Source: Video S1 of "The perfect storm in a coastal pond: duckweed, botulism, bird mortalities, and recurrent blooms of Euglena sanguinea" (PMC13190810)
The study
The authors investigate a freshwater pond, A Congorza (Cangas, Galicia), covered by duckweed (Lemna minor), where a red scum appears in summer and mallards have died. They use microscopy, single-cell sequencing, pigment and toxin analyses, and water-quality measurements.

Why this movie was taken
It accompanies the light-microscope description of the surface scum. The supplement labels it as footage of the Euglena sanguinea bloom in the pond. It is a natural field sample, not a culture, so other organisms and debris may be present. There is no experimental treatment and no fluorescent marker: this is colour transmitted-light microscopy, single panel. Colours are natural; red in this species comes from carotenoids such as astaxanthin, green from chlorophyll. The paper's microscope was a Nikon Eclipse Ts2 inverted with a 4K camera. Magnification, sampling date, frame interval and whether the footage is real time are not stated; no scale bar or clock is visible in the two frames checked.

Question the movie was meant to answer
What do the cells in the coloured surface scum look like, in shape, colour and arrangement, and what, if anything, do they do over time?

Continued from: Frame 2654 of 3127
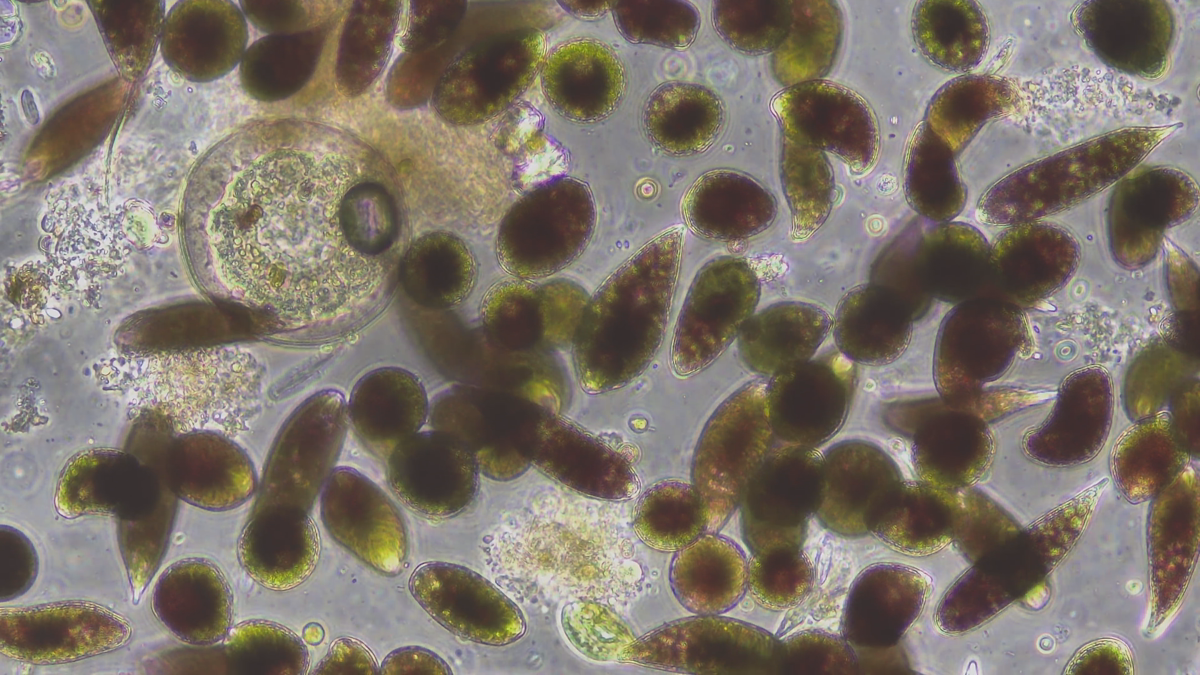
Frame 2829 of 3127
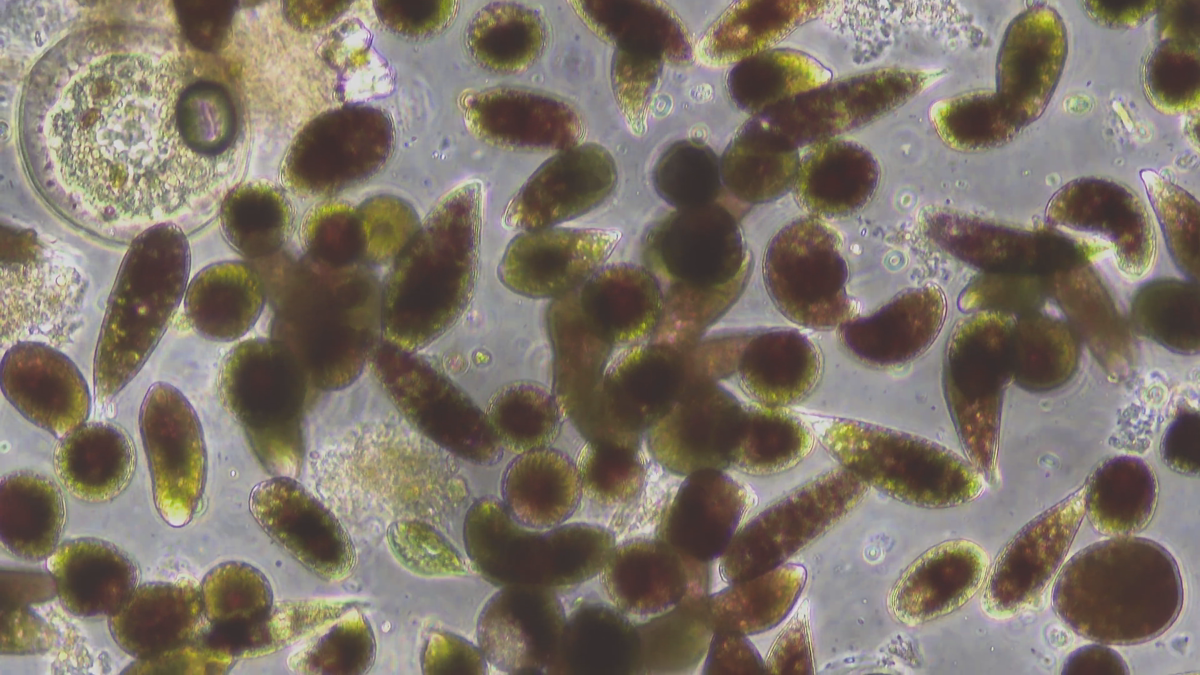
The spindles are thinning out their own crowded spots by gliding, blunt end first, with outlines largely intact. Two that lay crossed draw apart in opposite directions; another slides off the sphere it covered, exposing its pale tail; the one over the probable *Arcella* moves clear of its rim. Each covers less than a body length, so thrust is probably weak or impeded by neighbours.

Other cells reshape by metaboly. A pointed oval above the central clump first shortens until nearly round, then stretches out a pale tip, and an oval near the long spindles lengthens and tapers. In an entwined pair, one cell straightens while its partner rounds up, then draws out again: reversible shape change, not one-way encystment.

The clean spheres remain closed. Their radial chlorophyll streaks, probably chloroplast lobes, sharpen with focus rather than pigment movement. The *Arcella*-like shell and its bubble hold their size, while brown inclusions keep shifting in the cytoplasm, so the amoeba is alive. The much larger, evenly red body that enters is probably the one that lay beside the amber mass early on; it could be a swollen *Euglena*, a cyst or another organism.

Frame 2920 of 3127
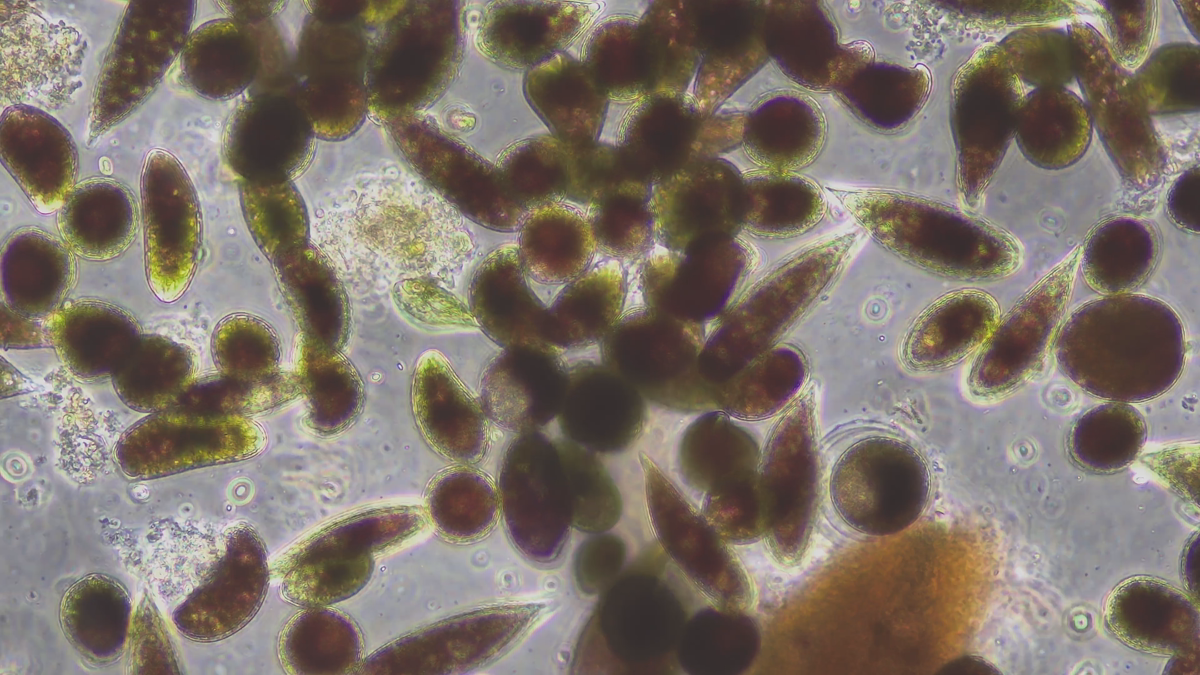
The *Euglena* keep contracting and extending where they lie, and contact with neighbours does not prevent it. Left of the central clump, an oval cell lengthens into a bent rod until it bridges the cells on either side, while the pale-tipped teardrop below loses its point and becomes a stubby, lobed form. A crescent near the top contracts towards round as its notched partner pushes out a short, pale neck, and a bean-shaped cell seems to fold into a U, though two overlapping cells could look similar. Unequal sliding of pellicle strips probably produces these local bends and lobes.

The amber mass seen early has come back into view. Its surroundings then held mostly spheres; now most cells near it are spindles, ovals or bent forms, so the shift towards elongation extends beyond the amoeba's corner.

Gliding continues more modestly: the spindle right of the clump moves about a quarter of its length, blunt end first, with its outline intact.

The clean spheres and large red body remain unchanged. A newly exposed sphere has a separate, layered envelope around half-dark, half-granular contents. It may be a cyst, but could be another organism; sharper focus reveals its envelope, so I cannot claim encystment happened here.

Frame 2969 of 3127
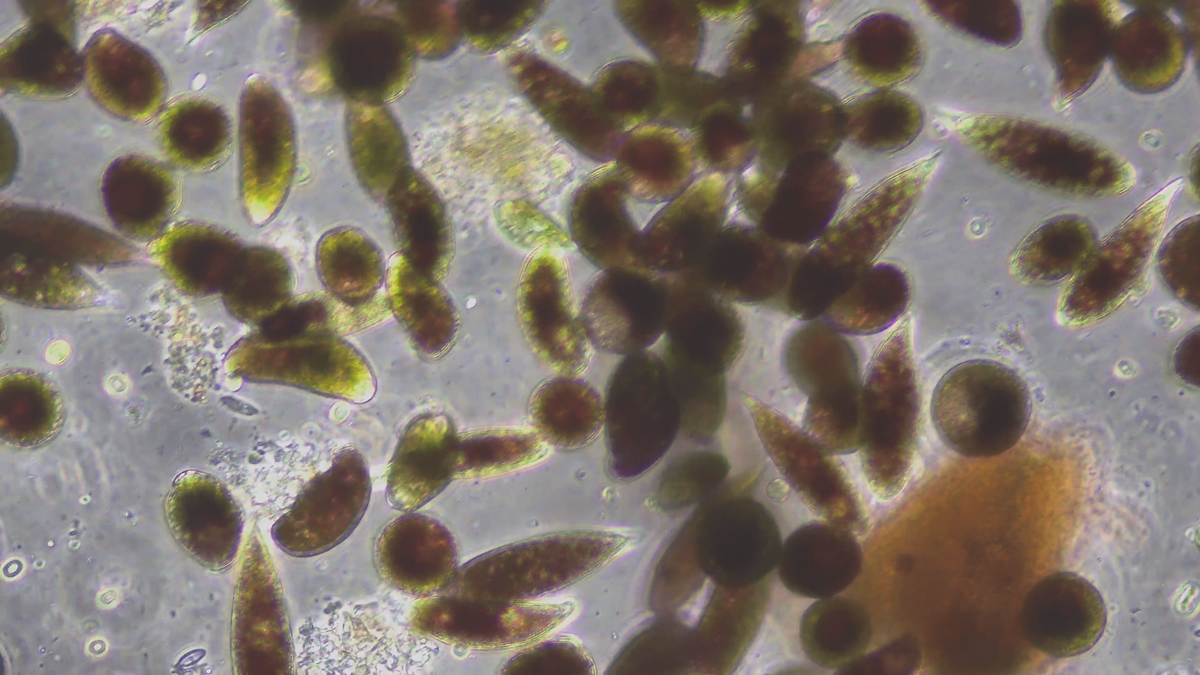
The *Euglena* continue reversible metaboly, and some round-looking cells are among those lengthening. At the lower end of the chain left of the clump, a nearly round cell draws out into an oblong with a pale, blunt tip. Closer to the clump, a plump teardrop slims into a longer oblong, while the rod below the chain becomes a curved slab with a pale, narrowed corner. Each barely travels relative to its neighbours, consistent with pellicle strips sliding around shifting contents.

Beside the chain, a sphere with a clear double border becomes slightly oval. Tilting may contribute, but a clear double border alone no longer marks a cell as resting, as I had suggested. Its finely beaded edge could be pellicle strips seen in section.

In the overlapping pair farther down, one cell swings upright and appears shorter and rounder, exposing its narrow partner. Most other spheres stay closed. The layered envelope fades with focus, while the sphere inside looks unchanged.

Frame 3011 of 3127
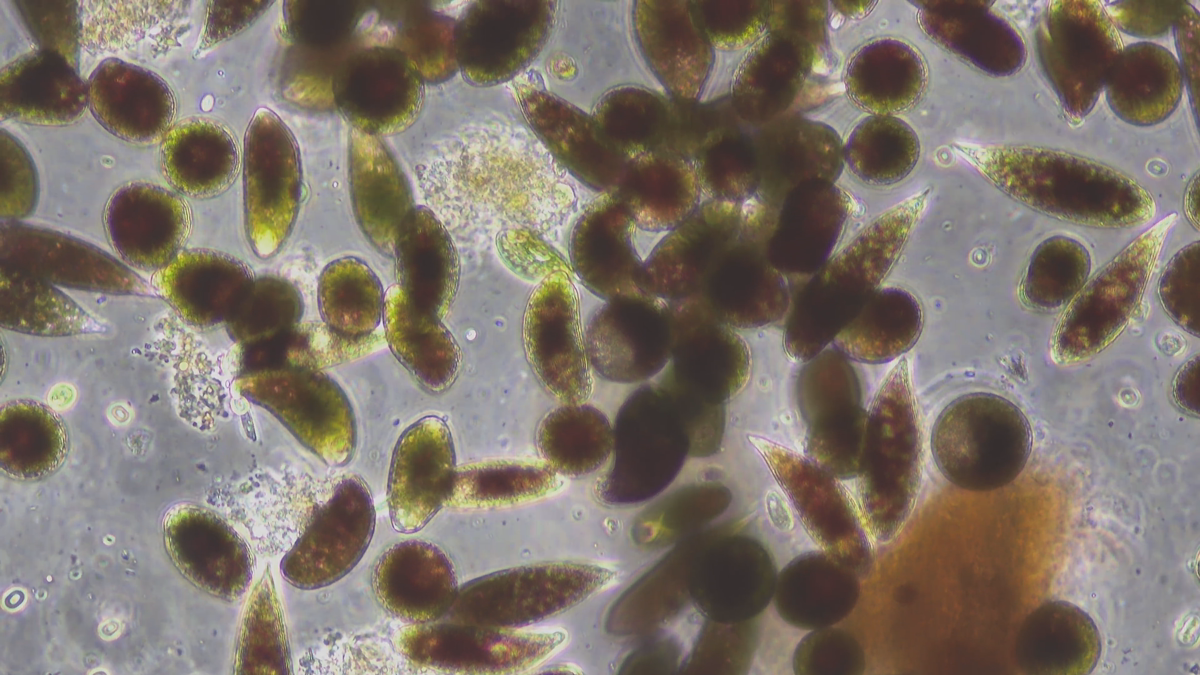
The *Euglena* are still bending and turning rather than travelling, and one shows how a cell can swing about an anchored end. The curved slab beside the left debris keeps its pale, narrow tip in place while the chlorophyll-rich end sweeps steadily downward. Its body narrows near the tip, so turning and metaboly probably combine. A small, diatom-like rod at the tip swings too, so sticky mucilage may tether both, though no mucilage is visible.

The lobed cell nearby lengthens into a smoother, upright oval. By the clump, a dark teardrop bends into a twisted bean, and at the far right an oval becomes more compact and draws clear of its spindle neighbour; tilting could contribute to that. Fine parallel lines along two pale cells probably are the pellicle strips themselves, better direct support for the sliding mechanism.

Most spheres, the half-dark one and the large red body show no change beyond the final stage shift and refocus.

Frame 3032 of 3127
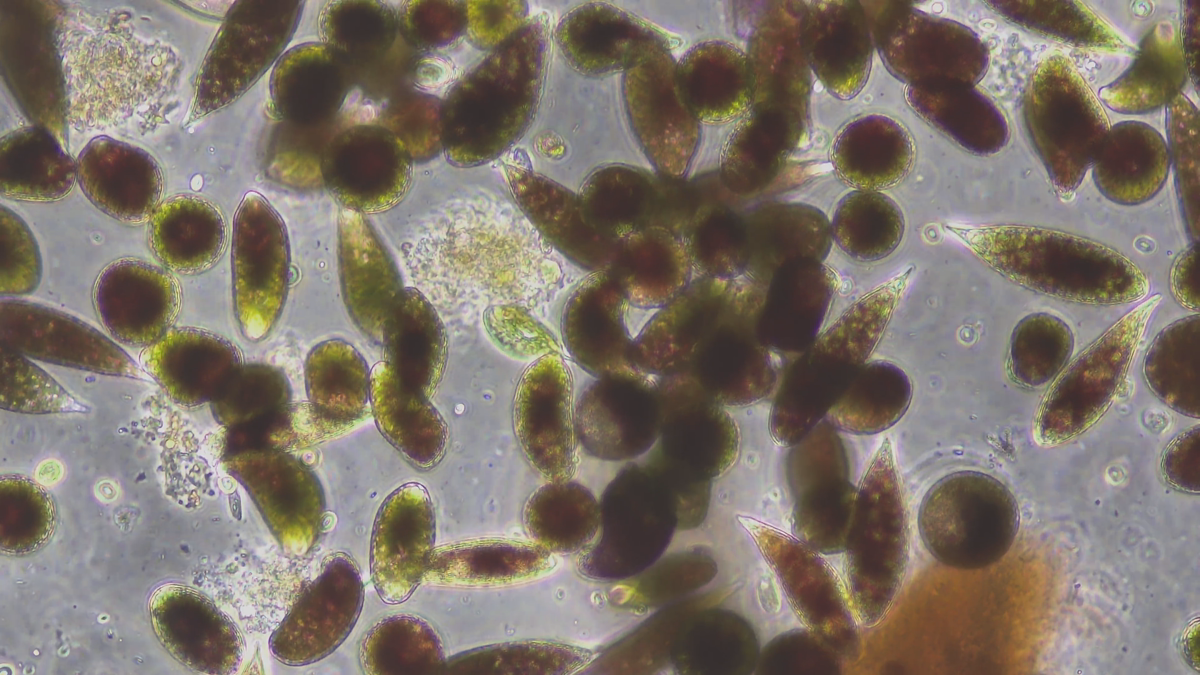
The *Euglena* barely change over this short interval, and nearly all of the displacement is stage movement. The curved slab beside the left debris is the main exception: its chlorophyll-rich end swings farther down while its narrow tip stays put, and its body looks broader. It still appears to pivot about a held point, with turning and mild metaboly combined. The upright spindle left of the clump slips very slightly past its neighbouring spheres, chlorophyll-bright end first, with its outline intact, so any gliding is weak.

Spheres and some elongated cells share a fine, beaded border that blurs and returns with focus. It is therefore probably a normal surface feature: pellicle strips in section, or mucocysts, the mucilage-secreting bodies beneath the pellicle, whose spindle shape is one of this species' diagnostic characters (PMC5982438). The spheres stay closed, and carotenoid stays concentrated in their cores, with no visible redistribution.

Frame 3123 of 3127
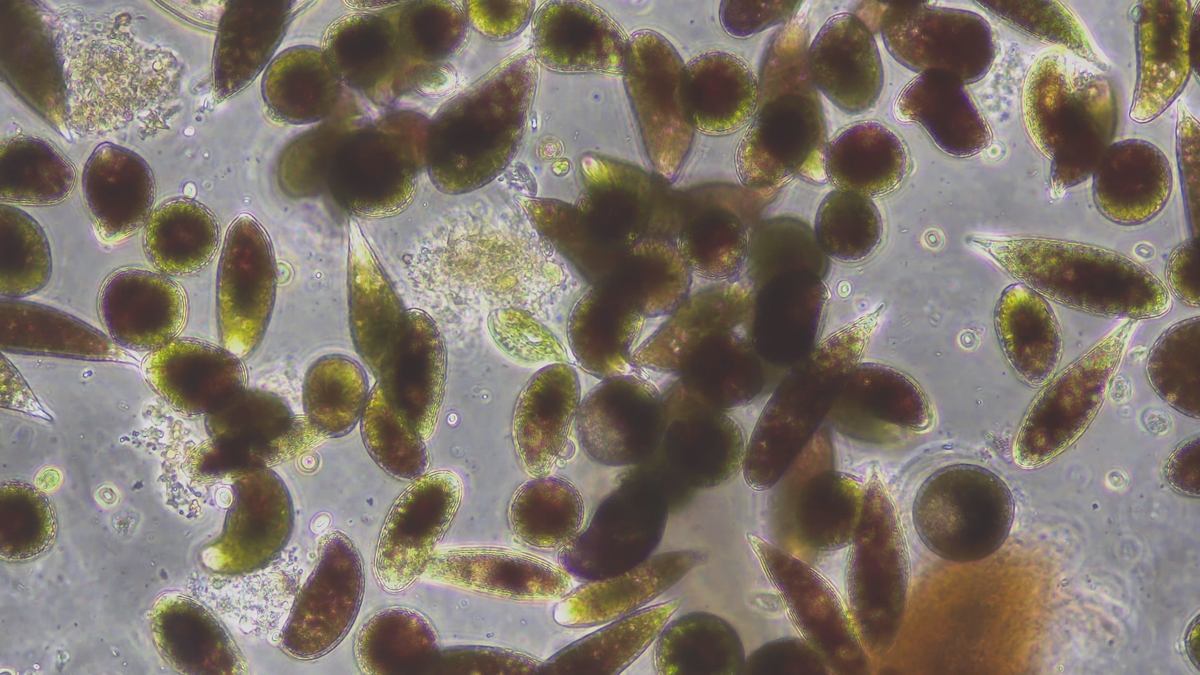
The *Euglena* end the clip still reshaping by metaboly. The curved slab beside the left debris curls steadily into a crescent as its chlorophyll-rich end sweeps toward the debris. Bending now accounts for much of what I described as a pivot about a held tip, probably through unequal pellicle-strip sliding on its two sides.

Near the isolated long spindles, a nearly round cell lengthens into an oval, and a plump cell right of the central clump draws out a narrower end. In contrast, an oval left of the clump contracts almost to a sphere, again showing that roundness alone does not mark rest. Tilting may contribute to these changes.

The spindle crossing the plump cell glides about a quarter of its length, blunt end first, with its tail trailing. Most spheres, including the half-dark one, stay closed. Carotenoid cores appear more distinct in some cells as focus and shape change, but I see no clear pigment migration.

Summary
The scum is dominated by *Euglena sanguinea*, whose pellicle of protein strips lets each cell either hold a streamlined form or reshape by metaboly, probably as strips slide past one another. At frame 1 about four in five cells were round, the rest mostly tailed spindles, many with carotenoid concentrated inside a chlorophyll-rich rim. By frame 351 spindles were slowly travelling blunt end first with outlines intact, consistent with gliding or weak flagellar thrust; no flagellum was resolved. In the same stretch one round cell lengthened into a spindle and a long cell bunched up. Similar changes in both directions followed (1065 to 1457, 1541 to 2325), so roundness alone does not mark rest. From about frame 2400 the stage returned to the starting field, identified by a shelled amoeba and later an amber mass. There roughly half or more of the cells were now elongated, and reshaping, turning and short glides continued to the end. Many clean spheres stayed closed while in view. I saw no pigment migration, division, completed encystment or hatching. Other fields were visited between.

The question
The movie answers this largely. Appearance is clear: frames 1, 2325 and 2920 show spheres, ovals, teardrops, crescents and tailed spindles, with red-brown carotenoid-rich interiors and green rims or patches. Cells lie singly, in touching rows or in overlapping clumps, among debris and other organisms. Activity is also clear: some glide (351, 1457, 2829), others bend, contract or extend (351, 673, 1457, 1933, 2325, 3123), and the field seen at both ends shifts from mostly round to about half or more elongated. The movie leaves open why that shift happens, and whether still spheres are resting, encysted or stressed. Without scale or timing, size and speed cannot be measured, and slide preparation may have altered shape, behaviour and grouping. It cannot test bloom formation, toxicity or the mallard deaths.

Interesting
1. The starting field became more elongated by frames 2654 to 2920. That the field is the same is nearly certain; the counts are rough because cells overlap, and some spindles may have glided in. Recovery from sampling, or lamp light and warmth, could drive unrounding. Film one fixed field, with and without agitation or strong light.

2. Two kinds of round cell may coexist: contracted cells that re-extend, often keeping a pale tip, and spheres that stay closed, perhaps palmelloid or early cysts. Reversible rounding is fairly certain; two distinct states are not, since a double-bordered sphere became slightly oval (2969). Track single cells for hours with wall or mucilage stains and viability dyes.

3. The probable *Arcella* widened its bubble more than twofold between frames 301 and 2587 while its shell stayed the same size. If this is gas, it may be adjusting buoyancy, as known in *Arcella*. Growth is fairly certain; purpose is not.

4. Fine beading borders spheres and some elongated cells (3032). It could be pellicle strips in section or mucocysts, whose mucilage might bind scum. Beading is fairly certain, its identity is not. Use electron microscopy and lectin or alcian blue staining.

5. Carotenoid fills most of many spindles but is often central in rounder cells. Contraction may repack pigment, or the difference may reflect light history or viewing depth. Confidence is low. Image fixed-focus cells in three dimensions during shape change and controlled light shifts.

